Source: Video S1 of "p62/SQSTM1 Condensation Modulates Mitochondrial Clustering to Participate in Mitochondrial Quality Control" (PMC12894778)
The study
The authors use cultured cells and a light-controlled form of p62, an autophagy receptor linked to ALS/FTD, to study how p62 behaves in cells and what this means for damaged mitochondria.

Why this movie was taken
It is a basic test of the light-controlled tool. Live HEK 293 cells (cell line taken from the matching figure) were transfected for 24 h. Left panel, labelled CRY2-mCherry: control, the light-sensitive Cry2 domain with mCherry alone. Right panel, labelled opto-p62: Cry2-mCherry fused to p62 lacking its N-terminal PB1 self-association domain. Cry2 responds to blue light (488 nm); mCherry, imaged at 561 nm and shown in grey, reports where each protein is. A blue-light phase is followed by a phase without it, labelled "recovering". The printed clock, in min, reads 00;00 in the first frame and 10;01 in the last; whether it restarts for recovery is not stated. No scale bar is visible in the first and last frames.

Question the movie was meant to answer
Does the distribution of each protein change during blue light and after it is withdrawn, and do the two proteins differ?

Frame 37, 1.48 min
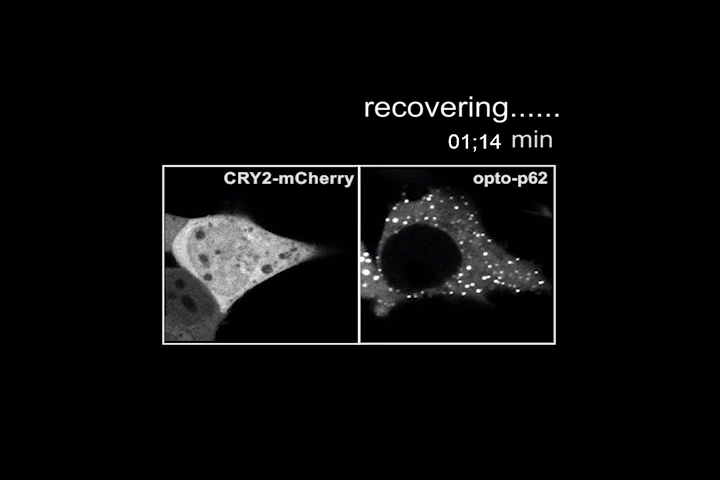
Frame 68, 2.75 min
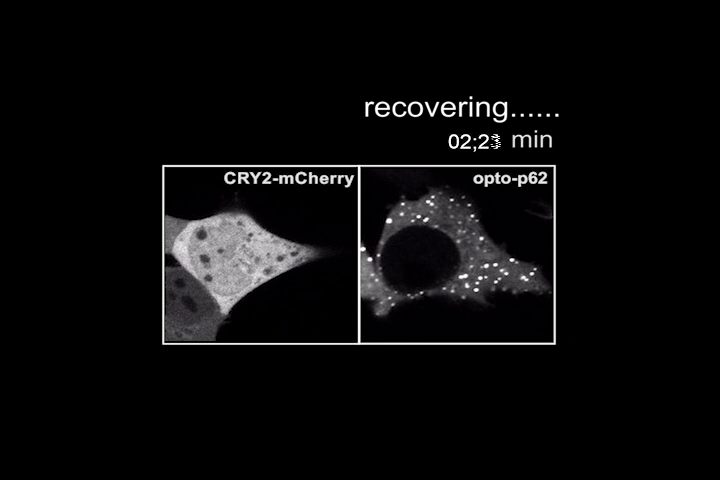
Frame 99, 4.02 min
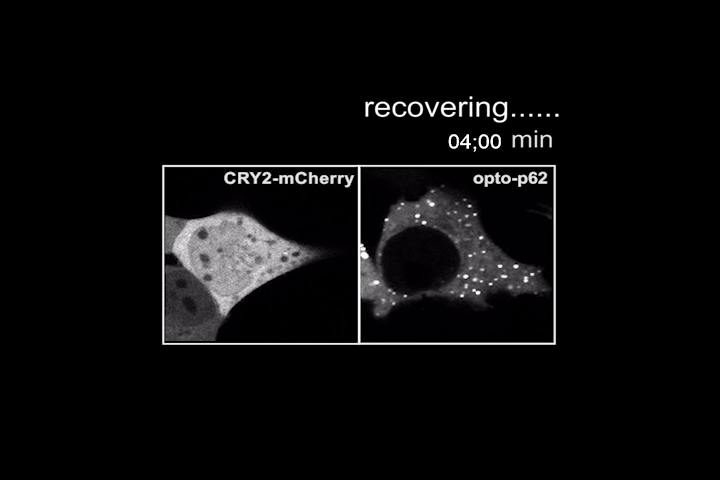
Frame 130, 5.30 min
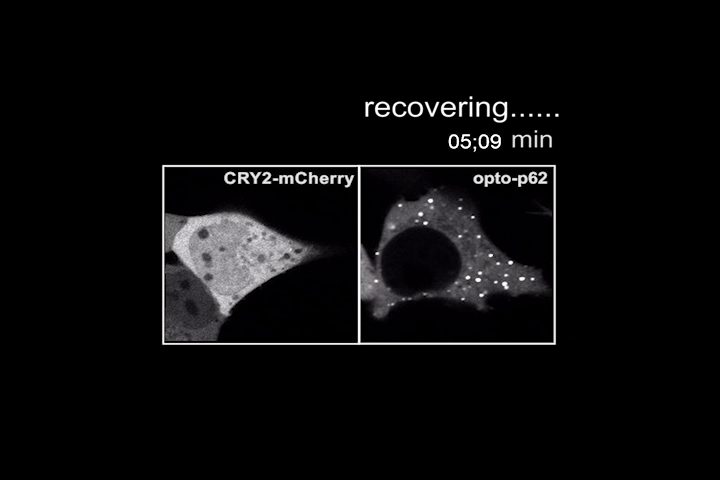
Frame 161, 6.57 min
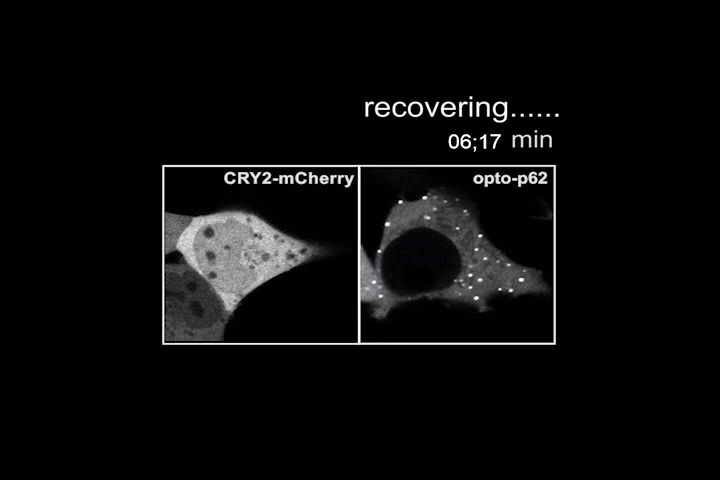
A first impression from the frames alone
Opto-p62 lost from puncta is not fully accounted for in the diffuse pool. Seen, using measurements in the notes: the diffuse pool falls by about a quarter (main cell) to a third (neighbour) as puncta form. About four fifths of the puncta are gone by the end, yet the main cell's pool ends only up to about 5% above its low, while the neighbour's recovers by about a fifth. Established: soluble oligomers too small to resolve should still count as diffuse mCherry signal, so slow Cry2 relaxation alone would not hide the protein. Inference: the missing protein may sit in assemblies outside the imaged plane, be bound to organelles or ubiquitin-rich structures there, or be lost to bleaching. The control's steady peripheral cytosol argues weakly against strong bleaching, although its nucleus dims and it is another construct in another cell. The cell-to-cell difference suggests that release depends on expression level or local partners.

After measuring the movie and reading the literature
Cytoplasm stays dim after light-made p62 droplets dissolve
In one filmed cell the cytoplasm stays dim after light-made p62 droplets dissolve, probably because the dye bleaches and the imaged slice of the cell changes, although 6 to 15 percent of the signal is not firmly explained.

What cannot be tested comes first: there is no z-stack and no opto-p62 cell imaged without blue light. Bleaching and focus in the p62 cell are therefore inferred.

What is seen: a blue pulse gathers opto-p62 into puncta that then mostly dissolve. The main cell's diffuse median falls from 84 to 62 and ends at 64; the neighbour's falls from 155 to about 108 and ends at 128. The reader's numbers hold.

The reader took the control as steady. In the main control cell, the nucleus falls to 0.86 and the whole cell to 0.89-0.96, and each of the three control cells dims in at least one region, although the lower cell also has one region at 1.04 and two cells have moving outlines under fixed boxes. But the control does not explain everything. The p62 main cell ends at 0.82-0.84 of its starting total, so 6-15% remains after like-for-like correction. About 8% is lost in the first two or three minutes, when the control is nearly flat.

Where is the deficit? Diffuse signal rises during dissolution in 4 of 5 measured regions, by 9 to 26%; the right flank falls by 9%, and its total by 23%. The upper-right edge visibly fades. I infer a moving or thinning slice. The supposed difference between the two cells rests on n = 2, one cut by the frame, and is not evidence for expression-dependent release.

Video S2 tests whether a dip means lost protein. In fixed boxes, total falls after 19 of 20 pulses and climbs again after 16; the other four are all R321C, which barely condenses. WT returns in 4 of 4. So the dip is tied to condensation and usually reverses. This also counts against me: the main cell of Video S1 does not reverse as a whole, and WT in S2 shows little bleaching in its first cycle, under settings not known to match.

The paper reports disassembly and plots re-entry as percentages that appear to add to 100 (Fig 2C), which cannot show a lost total. Fig 3 shows ubiquitin in opto-p62 droplets after light but no recovery. Fig S2A could not be opened. Reversible light-made p62 droplets are known.

My reading is bleaching plus changed sampling, about 72%. A hidden store is neither shown nor excluded for the residue in this one cell. I score interest low.

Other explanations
1. Protein held outside the plane, punctate or bound: about 10%. For: 6-15% of main-cell total is unexplained and the early dip is not bleaching. Against: 16 of 20 S2 dips reverse; the loss is concentrated in 1 of 5 regions. Untested.
2. Dimming of mCherry in dense droplets or compressive display scaling: about 10% as main cause of the early dip. For: S2 dips reverse with dissolution and are small (3-5%) in the weak condenser R321C. Against: powers 1.3-2 do not make both S1 cells conserve signal; cannot explain an end deficit once puncta have gone.
3. Bound in the plane but not punctate: about 3%. Should still count in the section total. No marker.
4. Release set by expression or partners: about 3%. Only 2 cells, one truncated. With nucleus-and-lower-cell correction both diffuse pools end at 0.91, but at assumed powers 1.3-2 they are 0.82-0.88 and 0.86-0.89. No support, not excluded.
5. Degradation in 10 min: about 1%. Loss begins within a minute of the pulse.
6. Saturation: rejected.

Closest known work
Nearest opened: PMC11163288 (passages). Same: PB1 of p62 replaced by a light-driven module, droplets dissolve and re-form over cycles. Differs: iLID/ferritin, HeLa and U2OS, polyQ aggregates; large ubiquitinated aggregates lower free p62, a real sink not shown here. Left as new: only an unproven 6-15% residue in one cell.
PMC12894778 (source, opened): same cells, percent re-entry only.
PMC13604679 (passages): reversible Cry2-mCherry droplets in HEK293T with a diffuse Cry2-mCherry control.
PMC5482817 (passages): Cry2 clusters after 1 s light disassemble; clustering depends on concentration.
PMC8514450, PMC6704147, PMC13270050: search results only, not opened.

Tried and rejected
- Saturation: at most about 0.7%.
- Duplicate and blended frames: present; clean frames used.
- Background drift: 0-1 throughout.
- Gamma 1.3-2: does not conserve signal in both cells.
- My first claim that the control accounts for nearly all the loss: withdrawn. It used two small ROIs, and the lower-cell one is disturbed by movement; whole-cell control loss is smaller.
- S2 totals in a check used an intensity mask that shrinks when cytoplasm dims; replaced by fixed boxes without the fade. Absolute sums in a check for R321C and G425R include frame edges. In a check the S2 normalisation is spoiled by smoothing.

